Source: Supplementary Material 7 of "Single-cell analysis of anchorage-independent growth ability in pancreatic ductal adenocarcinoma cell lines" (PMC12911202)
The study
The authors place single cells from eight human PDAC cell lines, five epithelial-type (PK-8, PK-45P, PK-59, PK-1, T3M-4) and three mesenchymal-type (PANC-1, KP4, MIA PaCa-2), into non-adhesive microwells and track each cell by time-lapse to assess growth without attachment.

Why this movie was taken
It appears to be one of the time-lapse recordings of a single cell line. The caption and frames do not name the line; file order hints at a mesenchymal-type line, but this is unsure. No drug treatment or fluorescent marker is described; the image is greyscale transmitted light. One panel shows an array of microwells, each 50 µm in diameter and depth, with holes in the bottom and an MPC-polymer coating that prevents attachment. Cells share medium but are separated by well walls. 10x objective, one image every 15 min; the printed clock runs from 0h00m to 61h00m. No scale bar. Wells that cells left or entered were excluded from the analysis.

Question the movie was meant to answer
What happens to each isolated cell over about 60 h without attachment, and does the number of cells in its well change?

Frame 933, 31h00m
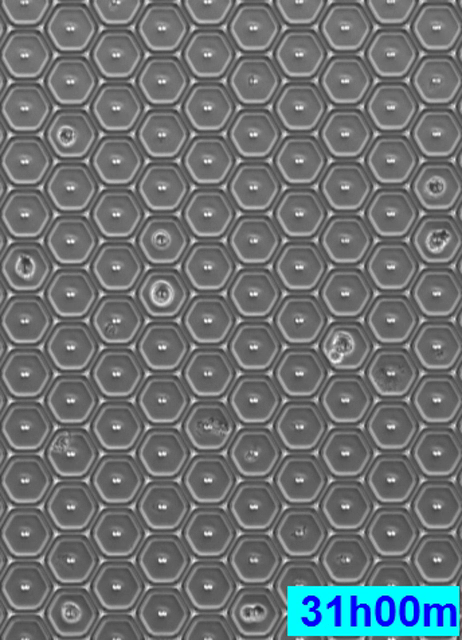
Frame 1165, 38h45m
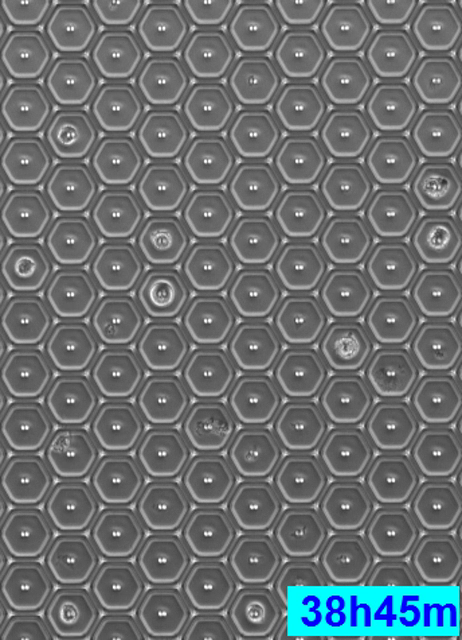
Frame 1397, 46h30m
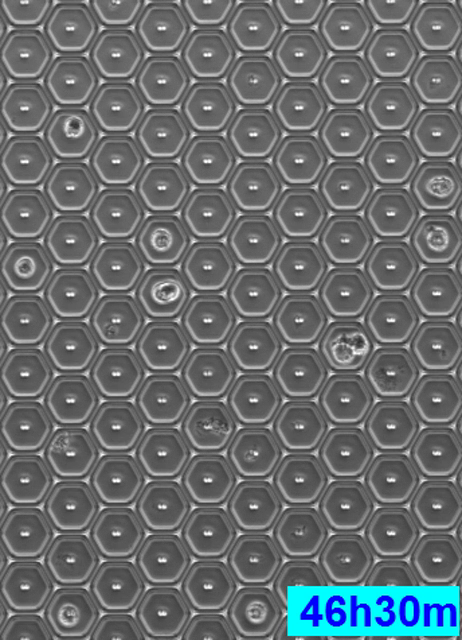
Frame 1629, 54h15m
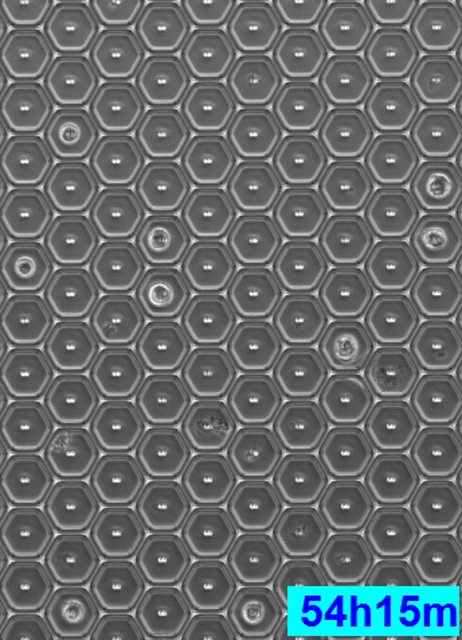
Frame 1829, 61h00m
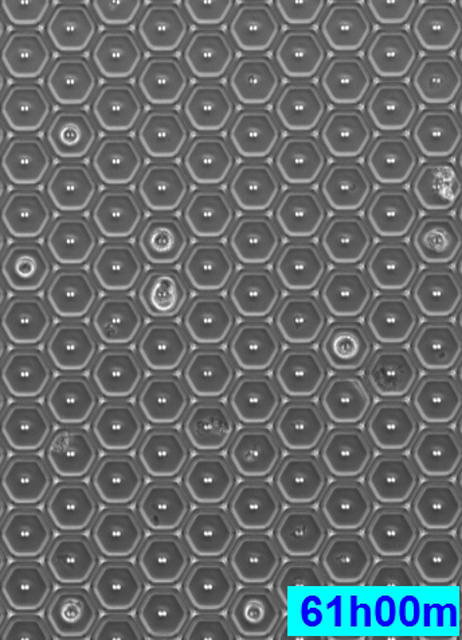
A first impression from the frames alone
A small cell seems to cross the wall and leave a lasting flattened crescent on the far side. Seen: the small partner is beside the large cell at 48h45m, presses on the wall near 49h, and is gone by 50h15m, when faint curved lines lie just beyond that wall. A crescent persists to 61h00m and its shape varies. Only one round cell remains. Inference: the cell escaped and spread on the ridge or upper wall, so it could still adhere despite a day or more detached. Lysis or hiding beneath the partner are alternatives. If it spread, a well that loses a cell may be selecting a cell able to find residual adhesion.

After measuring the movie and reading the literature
A detached cancer cell seems to climb out
One of two round pancreatic cancer cells sharing a supposedly non-stick well vanished from it between two images, and a flat, shape-changing object then sat on the wall junction beside the well for 12 hours and shifted along the wall, most simply because the cell climbed out and spread; this was seen once.

These wells are meant to stop cells from holding on to anything. What follows is one event in one well, with no marker of life, membrane or adhesion, and no such test can be run on this movie.

Two round cells of unequal size sat together in a well from the first frame. The field matches the PANC-1 panel of Fig. 3, so the line is very probably PANC-1. At file frames 1473-1481, about 49 h, the smaller cell lay against the lower-right wall. In the next 15-min image it was gone, one round cell remained, and bright streaks lay on both sides of that wall. Over the next hour the streaks became smooth bands, one of them the reported crescent in the well below.

I subtracted the median of 89 equivalent wall junctions imaged at the same time. This junction was ordinary before the event (0.056, rank 44 of 89) and the most abnormal afterwards (0.16 to 0.20, largest other 0.10-0.13) until 61 h. The residual reaches into three wells, so the crescent is one edge of a larger object over the junction. It showed no net movement for about 8 h. From about 58 h its bright edge moved 7-8 pixels along the wall between the two neighbouring wells. The shift began before a late focus change, but the final lengthening may partly be focus.

The simplest reading is that the small cell climbed out, flattened on the ridge or upper wall and later crawled (inferred, about 72%). A burst cell leaving a membrane sheet is the main rival (about 16%): it fits the sudden change and the still period, but less easily the lack of debris and the late shift. An optical effect is nearly excluded. The cell body was never seen on the wall.

Nothing similar lasted on a wall in 0 of 5 other recordings showing it, of which only four could be tested numerically.

The paper already allows for such cells: leavers were excluded, and only wells starting with one cell counted, so this well should not affect its results. It does not describe or count escape, and the crescent is visible, unmarked, in Fig. 3. Escape over repellent walls is known: smooth muscle cells crossed coated tops and held to sidewalls in PMC10020314, and 293T cells grew up silicon walls in PMC2980494. The same group showed PANC-1 spheres spreading after a week in low-attachment plates. The observation is therefore real, its cause is inferred, and it is best seen as one more case of a known failure of non-stick wells. The proposed selection of adhesive cells is untested. A death dye and a membrane stack at ridge height would settle the identity.

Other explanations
1. The cell burst and left a membrane sheet on the wall (about 16%). For: abrupt change, low contrast, then hours without net movement. Against: no new granular debris, smooth bands, a late shift in one direction; a loose sheet could drift. Not excluded.
2. The partner is under or fused with the round cell, and the crescent is separate (about 4%). For: the two bodies overlap at times. Against: it does not explain an object appearing at the same wall in the same 15 min.
3. Optical edge, focus or drift effect (about 2%). Against: rank 1 of 89 junctions imaged at the same time.
4. Floating cell or debris landing there, or another cause (about 6%). Against: coincidence in time and place.
The first reader's claim that a well losing a cell selects for cells able to adhere is untested. This well held two cells from the first frame, so the authors' rule of one cell per well at the start should already exclude it.

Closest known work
Nearest: PMC10020314 (passages read). In microwells for single smooth muscle cells, cells left uncoated silicone wells; with another coating method, cells overcame the repellent coating and migrated across the top surface (67% failure, n = 6), and some attached to inner sidewalls. Lipidure-CM, known to me as an MPC-type polymer, confined cells best, over 3 weeks. Same: crossing of repellent walls. Different: adhesive glass floor, smooth muscle, longer culture. Left as new: only that one probable PANC-1 cell seems to do this from a well described as coated on its bottom and surrounding surfaces, after 49 h round.
PMC2980494 (passages read): adherent 293T cells grow up silicon walls; other cells explore walls and go out of focus. Different: silicon wells.
PMC10690954 (passages read): same group; PANC-1 spheres moved to normal plastic after 7 days in low-attachment plates adhere and spread. Different: spheres on an adhesive plate.
PMC9647090 (passages read): 80-90% of tumour cells in BSA-coated wells failed to adhere, so some did. PMC10298934 (term search only, no match). PMC12911202 is the source paper (read).

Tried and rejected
The automatic junction test first locked onto the wrong sublattice in MOESM8 and MOESM5; MOESM8 was refitted, MOESM5 failed again, so its numbers are not used. The crescent box ranked only 6th of 89 because other boxes contain cells; the junction disc was used instead. The bodies in the well look like three at 45-46.5 h and two at 46.9-49 h; a division was not resolved, so the lost cell could be the first small partner or a daughter. Six searches on escape and coating, plus two on related topics in the same set of eight minus overlaps, were not exhaustive: seven searches in all found no report of pancreatic cells spreading on MPC-coated ridges, which cannot show absence.

